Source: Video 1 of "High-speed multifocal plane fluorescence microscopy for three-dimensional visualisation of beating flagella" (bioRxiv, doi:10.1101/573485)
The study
The author splits the light path of a fluorescence microscope so that one camera records four focal planes at once, and uses this to study flagellum and cell movement in the unicellular parasites Trypanosoma brucei and Leishmania mexicana.

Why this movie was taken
It appears to be the initial test of the method (the layout matches Figure 1A-C). It shows live T. brucei procyclic forms (SmOxP9 line) in growth medium, with membranes labelled by the fluorescent stain FM 4-64FX; no other treatment. Panel A is the raw camera image: four sub-images of the same field, at focal offsets of 0.00 µm (0, bottom right), 2.72 µm (1, bottom left), 4.03 µm (2, top right) and 5.57 µm (3, top left). Panel B overlays the aligned sub-images, coloured by depth (red 0.00, green 2.72, blue-green 4.03, blue 5.57 µm). Panel C is the same overlay after filtering to highlight in-focus membrane. Recorded at 200 Hz (5 ms per frame); no clock is printed and the playback speed is not stated. Scale bars 10 µm.

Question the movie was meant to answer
How do the shape, depth and position of each cell and its flagellum change over time?

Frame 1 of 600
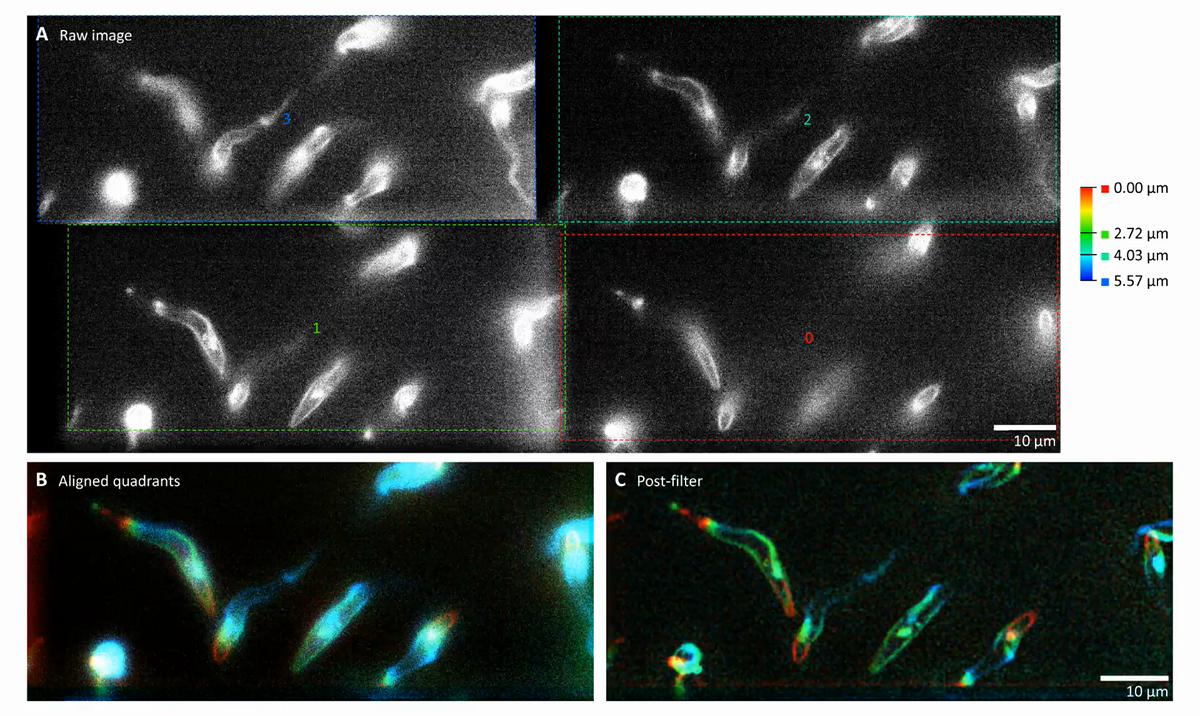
These are live procyclic *Trypanosoma brucei*, the tsetse midgut stage: slender cells whose shape is set by a microtubule corset beneath the plasma membrane. From other work, one flagellum emerges from a pocket near the posterior end and runs attached along the body to just beyond the thin anterior tip. Its axoneme, stiffened by a paraflagellar rod, usually beats tip-to-base, drawing the cell forward flagellum first; base-to-tip beats help it reorient. Because the flagellum is attached, each bend also deforms the body in three dimensions, which a single focal plane would miss.

FM 4-64FX outlines the cell and flagellar membranes. Brighter internal spots in several bodies are probably the flagellar pocket or endocytosed dye.

At this instant the cells hold different attitudes in depth. The long, curved cell arches through the volume, with its thin tip and opposite end sharpest at 0.00 µm but its middle at 2.72–4.03 µm. Its neighbour is steeply tilted, from a broad end at 0.00 µm to a thin, probably anterior, extension at 5.57 µm. The central spindle-shaped cell lies flatter, mostly around 2.72–4.03 µm. One cell looks compact and very bright, either rounded or seen end-on. The curvature suggests flagellar bending, but beat direction and swimming need later frames.

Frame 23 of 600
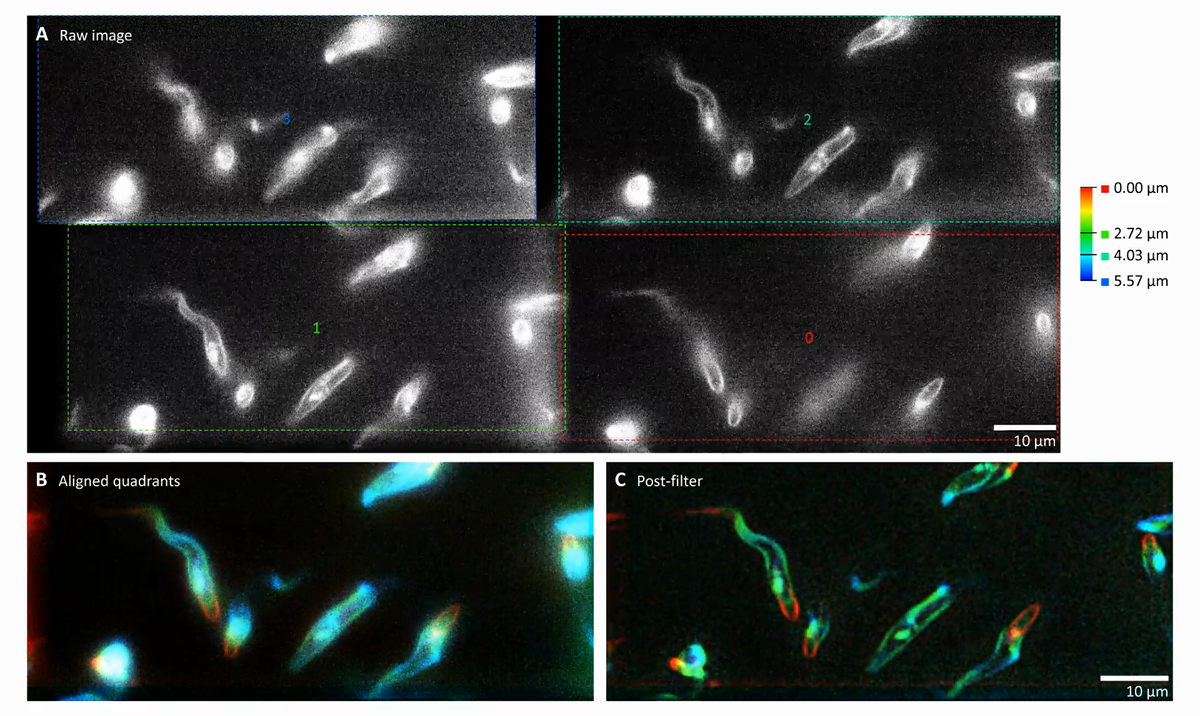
In roughly 110 ms, flagellar bending reshapes these cells while their bodies barely travel. The long cell goes from a single broad arch to a sinuous S. The kink its thin anterior part starts with slides outward and runs off the tip within about 80 ms, and a new bend then forms behind it, where the flagellum is still attached to the body. The bend is therefore moving from base toward tip, the reverse of the usual swimming beat, though one passage does not yet make a pattern. The broader body flexes too, as expected if the attached flagellum drags the corset with it. Its posterior end stays near 0.00 µm, almost in place.

The beat is clearly three-dimensional. The tilted neighbour's extension runs continuously at first, then its middle disappears and a distal piece sharpens at 4.03–5.57 µm, probably because the segment between arches above the deepest plane. The central cell's tip also sweeps while its body stays put.

The compact bright cell shows a thin, shifting projection, probably a flagellum, which makes a tilted or end-on living cell more likely, though rounding remains possible.

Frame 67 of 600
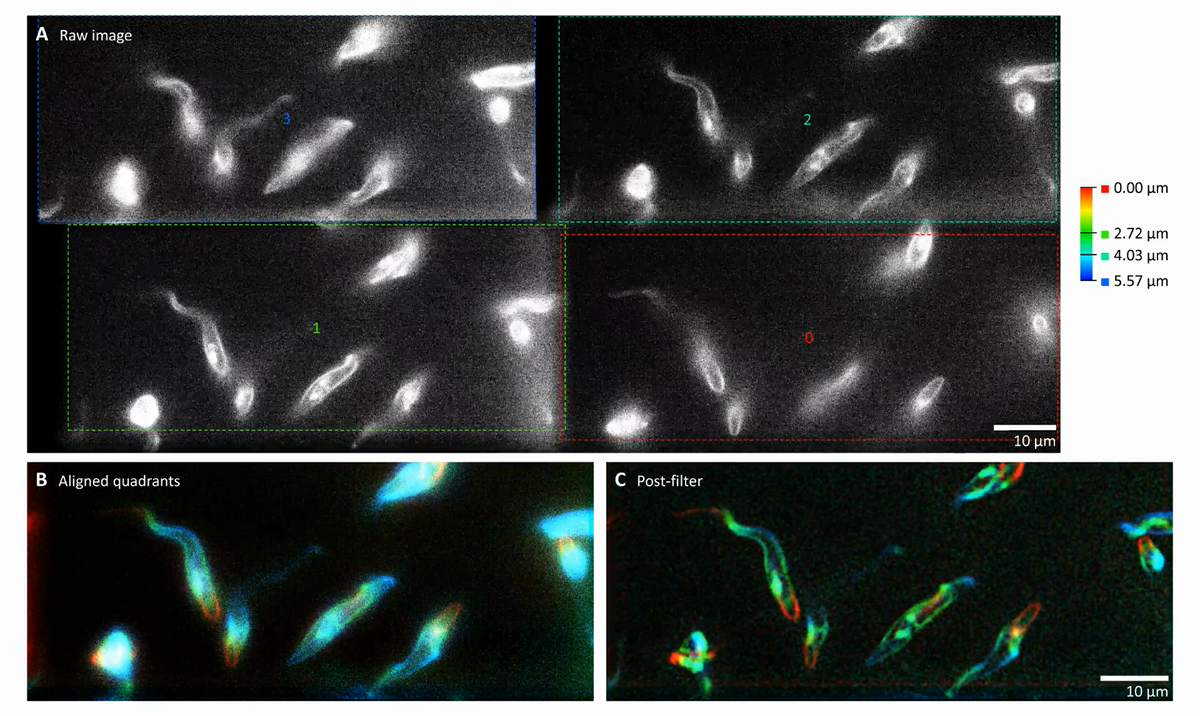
Over about 220 ms the flagella keep beating, but most cell bodies stay almost where they were, so the motor activity is producing little net swimming. The long cell completes roughly one beat cycle in about 200 ms (5 Hz): its anterior tip, first extended at 0.00 µm, kinks progressively, shortens to a stub in that plane, then extends again. The kink slides outward along the anterior until it leaves the tip, so this cell is beating base-to-tip. In the neighbour, too, each crest moves out to the tip, about 130 ms apart. Dynein-driven sliding in the axoneme powers beats in either direction. In bloodstream forms, base-to-tip beats occur in tumbling and backward-moving cells (PMC3499580), which fits the poor progress here.

The neighbour's extension, fragmented earlier, now runs continuously as a wavy line at 5.57 µm. This supports a single flagellum whose middle had moved out of focus.

The central cell's anterior end hooks while part of its edge comes nearer 0.00 µm and its opposite tip toward 5.57 µm, suggesting rolling or bending in depth. The compact cell's projection keeps changing position, making a live, beating flagellum likelier.

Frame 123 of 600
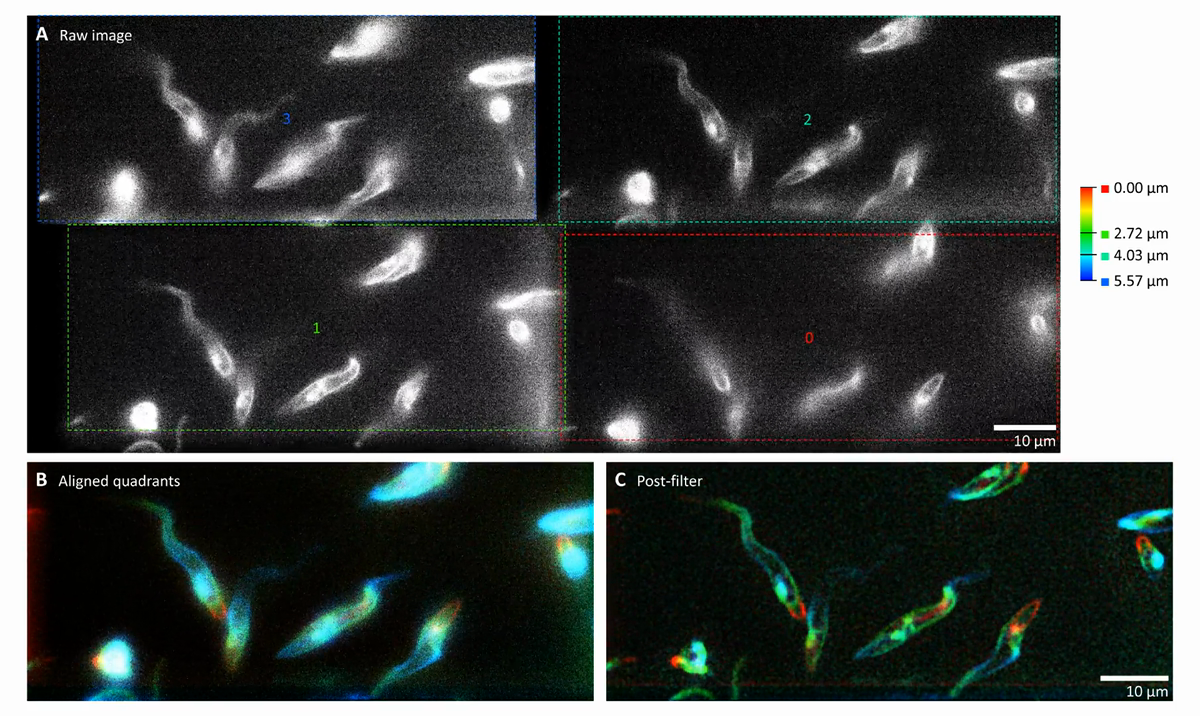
The flagella keep beating for these 280 ms and still carry the cells hardly anywhere sideways, but two cells now change their attitude in depth. The long cell relaxes its deep S into a gentler curve by about 100–140 ms, then forms shorter undulations along its anterior half. Meanwhile its tip leaves 0.00 µm for about 2.72 µm. The tilted neighbour's posterior end also loses sharpness at 0.00 µm, and more of its body appears at 4.03–5.57 µm. Other cells keep their sharp 0.00 µm outlines, so this is movement of these two cells rather than focus drift. Asymmetric beating is probably lifting or rotating them.

The central cell's thin anterior tip disappears and returns at 5.57 µm twice, ending hooked. It reappears about every 130 ms, so this flagellum beats at 7–8 Hz. That is slow beside the 18 Hz of forward-swimming bloodstream forms, and also below the 13 Hz of base-to-tip beats in backward-moving ones (PMC3499580). The neighbour's crests continue to run outward to its tip at a similar rate, so its beat too is still base-to-tip.

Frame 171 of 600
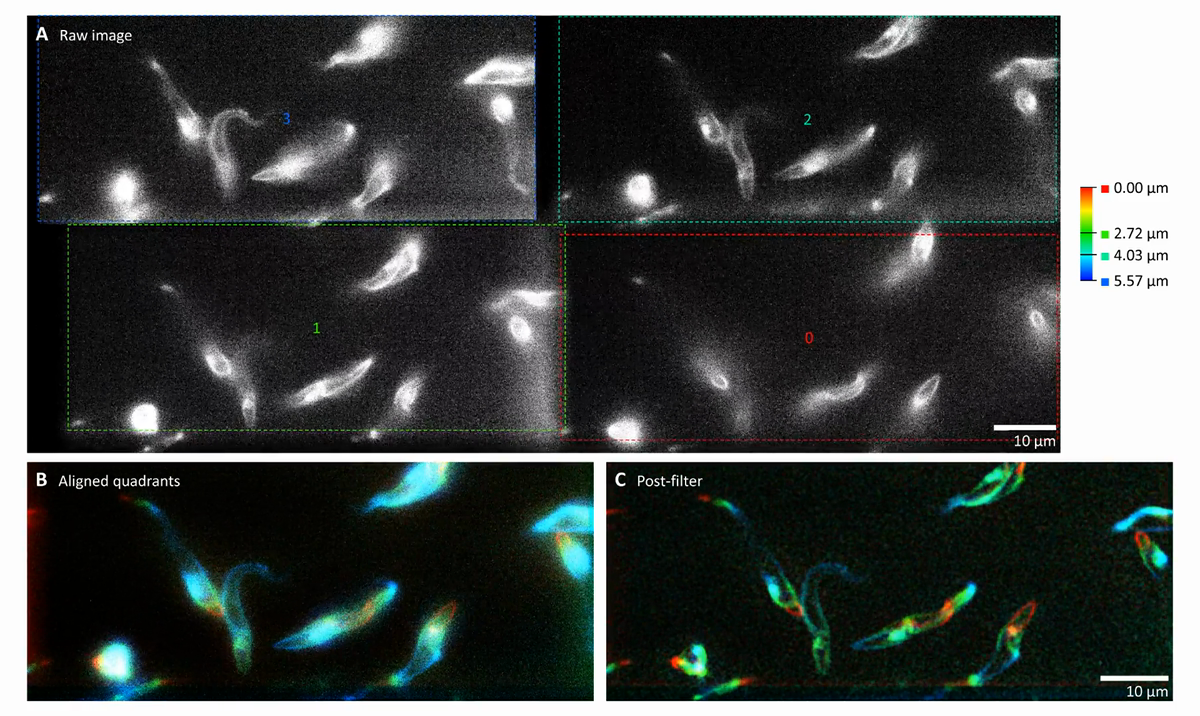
The long cell sends a large sideways bend out along its anterior and off the tip over these 240 ms. The bend starts in the mid-anterior and reaches the tip by about 170 ms, another base-to-tip wave, and leaves the cell nearly straight as seen from above. It is not straight, though: the mid-anterior part moves to 5.57 µm while the tip drops back through 2.72 to 0.00 µm, and the posterior end stays near 0.00 µm. A strongly three-dimensional beat is enough to explain this, although the cell may also have rolled about its long axis.

The tilted neighbour continues to change attitude. Its posterior outline leaves 0.00 µm for about 2.72 µm, and its body becomes long and continuous up to a smooth flagellar hook at 5.57 µm. It is therefore tipping flatter and rising, probably driven by uneven flagellar thrust.

The central cell's thin tip disappears, returns and disappears again at 5.57 µm as its flagellum keeps beating at about 7.4 Hz. The body hardly travels, but its long axis swings by a few degrees, so the beat is turning it.

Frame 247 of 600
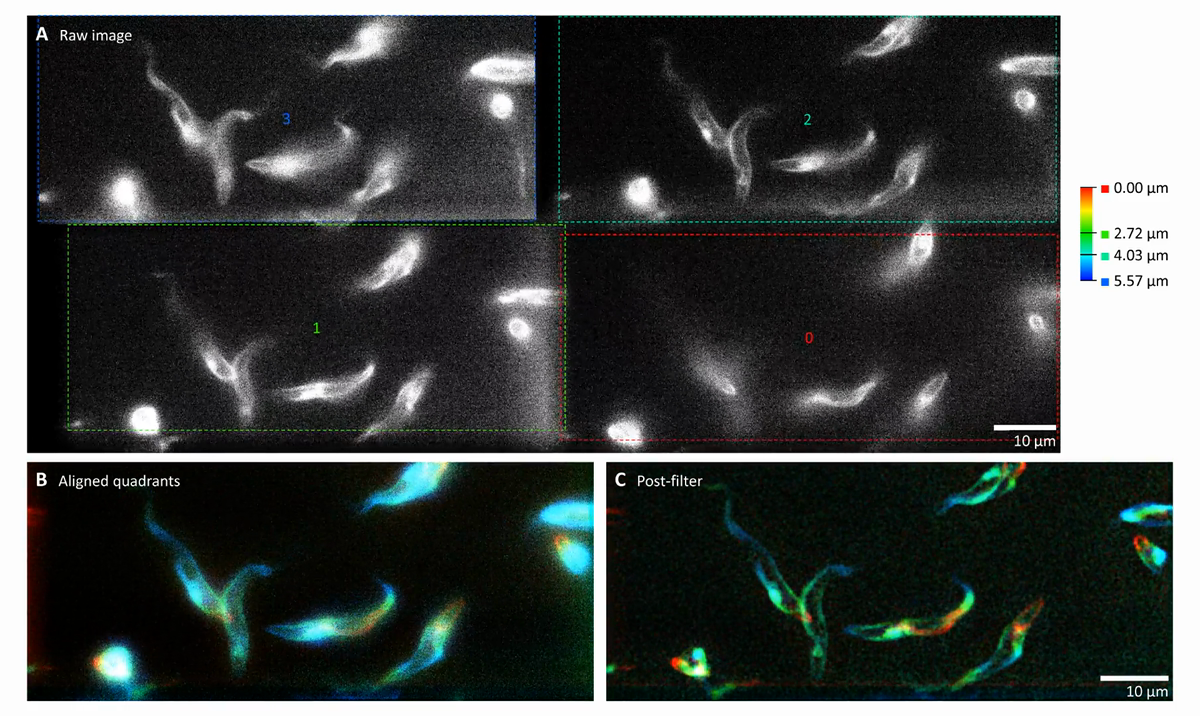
Beating continues for these 380 ms, but its main effect is to turn cells rather than carry them forward. The central cell's anterior end alternates between a hooked and a straighter form every 135 ms (7.4 Hz). Each bend forms where the anterior body dips to 0.00 µm and runs outward, curling the thin tip up to 5.57 µm, so this beat is base-to-tip as well. Its long axis meanwhile swings by roughly 20°, and its body slips about 1 µm posterior-first, probably because asymmetric base-to-tip beats turn the cell and push it slightly backward.

The long cell's tip moves repeatedly between shallow and deep planes, then sideways undulations return at 4.03–5.57 µm. The nearly straight shape seen earlier was therefore one phase of a three-dimensional beat, repeating here about every 210 ms.

The tilted neighbour keeps levelling, with its anterior body now at 2.72–4.03 µm, leaving mainly the flagellar tip at 5.57 µm. The cell beyond the central one keeps its posterior end at 0.00 µm; its thin anterior extension shortens to a bright spot and lengthens again as that flagellum beats.

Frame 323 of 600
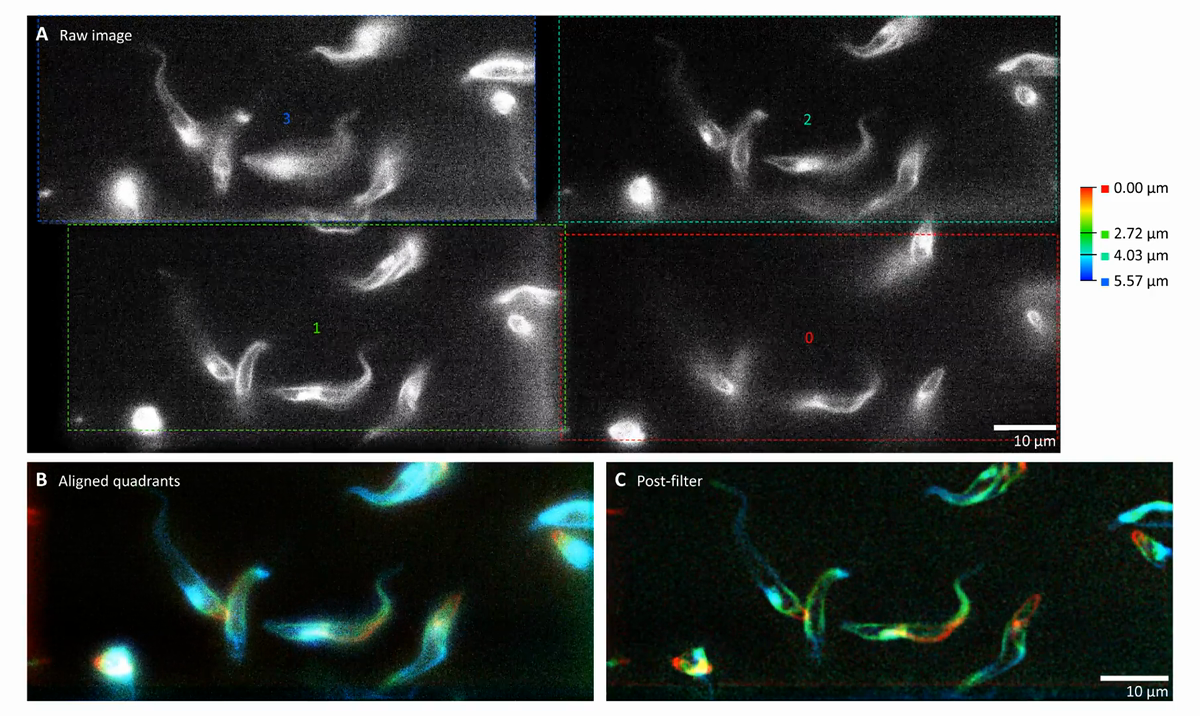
The neighbouring cells' flagella are now tipping their bodies in different directions, with still hardly any sideways travel in 380 ms. The neighbour that was levelling has passed horizontal: its anterior body now draws a crisp outline at 2.72 µm, while its posterior end has risen toward 4.03–5.57 µm, reversing its original tilt. Its flagellar tip still hooks to 5.57 µm and ends as a bright spot, probably because that segment points along the optical axis. The long cell steepens instead: its undulations smooth into a gentler curve, and its anterior half fades from 2.72 µm but stays clear at 5.57 µm.

The central cell alternates between a hook and an S-shaped anterior end about every 130 ms (7.5 Hz), with each bend still running out to the tip and its body almost fixed. More of its hook now lies at 2.72–4.03 µm, so the bending plane has probably rolled closer to horizontal.

The cell at the far edge arches, showing that bending extends into its broad body.

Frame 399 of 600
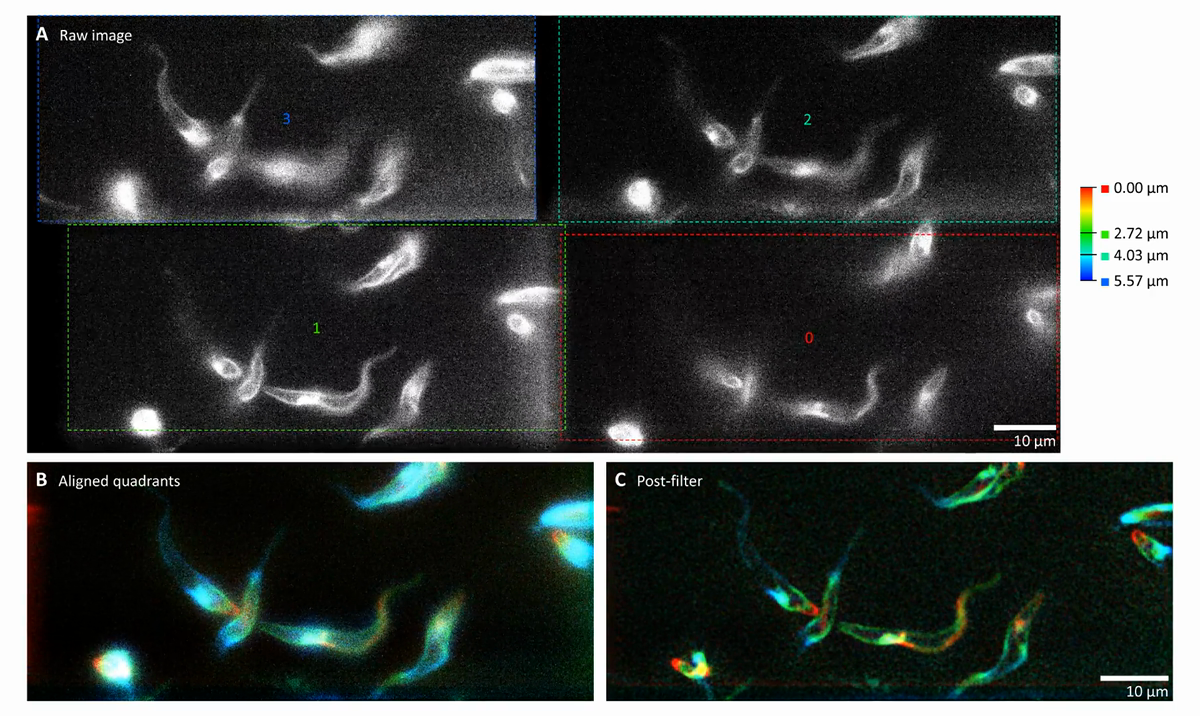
Beating in the cell beside the long one now passes through a recognisable cycle. Its anterior flagellum goes from a hook, with its bright tip at 4.03–5.57 µm, to a longer curve and then a straighter thin extension, then runs through the same order again about 245 ms later. A bright bend forms in the anterior body roughly every 125 ms and slides to the tip, but successive bends differ, so the full shape recurs only after two. The beat is thus base-to-tip, near 8 Hz, and alternates between two forms. Its posterior body stays in place while the long axis swings by roughly 15–20°, so the beating is reorienting it rather than propelling it.

The central cell still alternates between hook and S at about 7 Hz, its mid-anterior part dipping to 0.00 µm in each cycle. Its posterior loses sharpness at 4.03–5.57 µm and is clear at 2.72 µm, so the body is levelling. The cell beyond it levels too, its near end blurring at 0.00 µm. Uneven flagellar thrust, perhaps with surface contact, probably causes these turns.

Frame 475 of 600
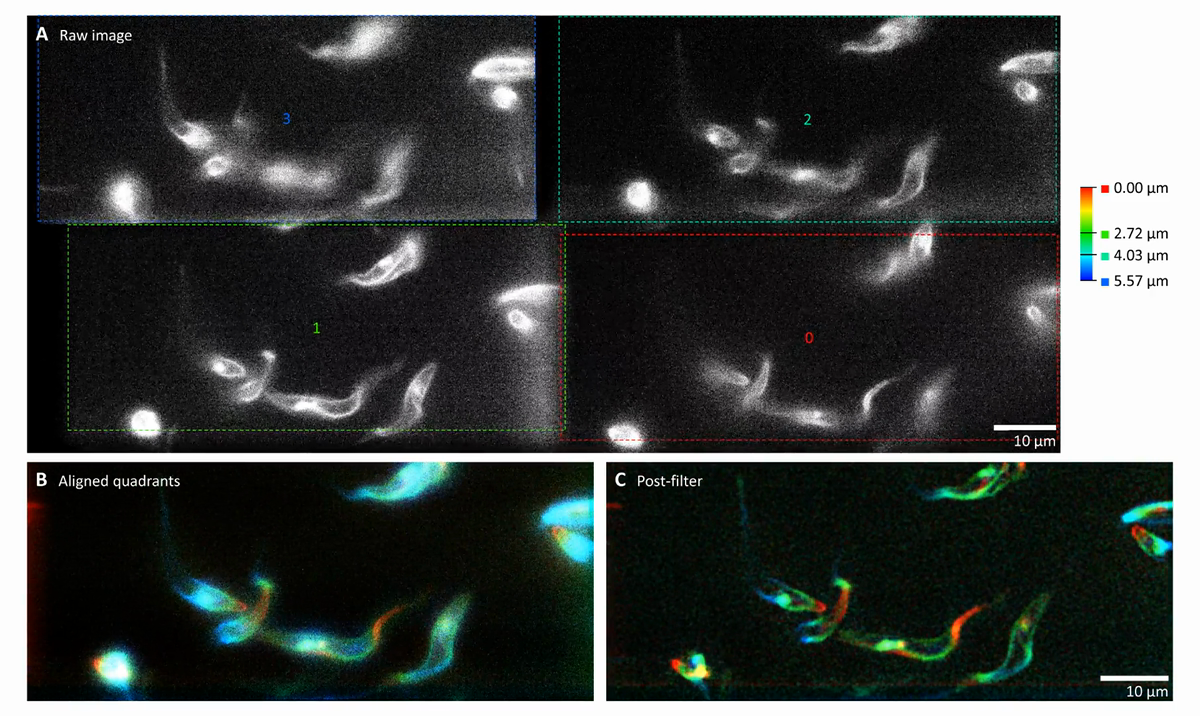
Over these 380 ms, the long cell's beat dies down while the others keep beating and turning. The long cell sends its last clear bend to the tip about 250 ms into the interval; its anterior then straightens at 4.03–5.57 µm and lies almost still. Either the flagellum has paused or its movement has passed above the deepest plane.

Its neighbour keeps tipping: its anterior body comes clearly into focus at 0.00 µm while its posterior end stays at 4.03–5.57 µm. Its flagellum turns back up to a bright spot near 2.72 µm, probably a segment seen end-on, so the beat bends sharply out of the cell's plane. This hook alternates with a straighter extension about every 125–130 ms, near 8 Hz, with the full shape again matching best after about 250 ms.

The central cell goes between an upright and an S-shaped anterior every 145 ms (6.9 Hz), slightly slower than before, its bends still running base-to-tip. Its body has shifted about 1 µm.

The cell beyond the central one has nearly levelled, with its near end leaving 0.00 µm and its outline crisp at 2.72 µm.

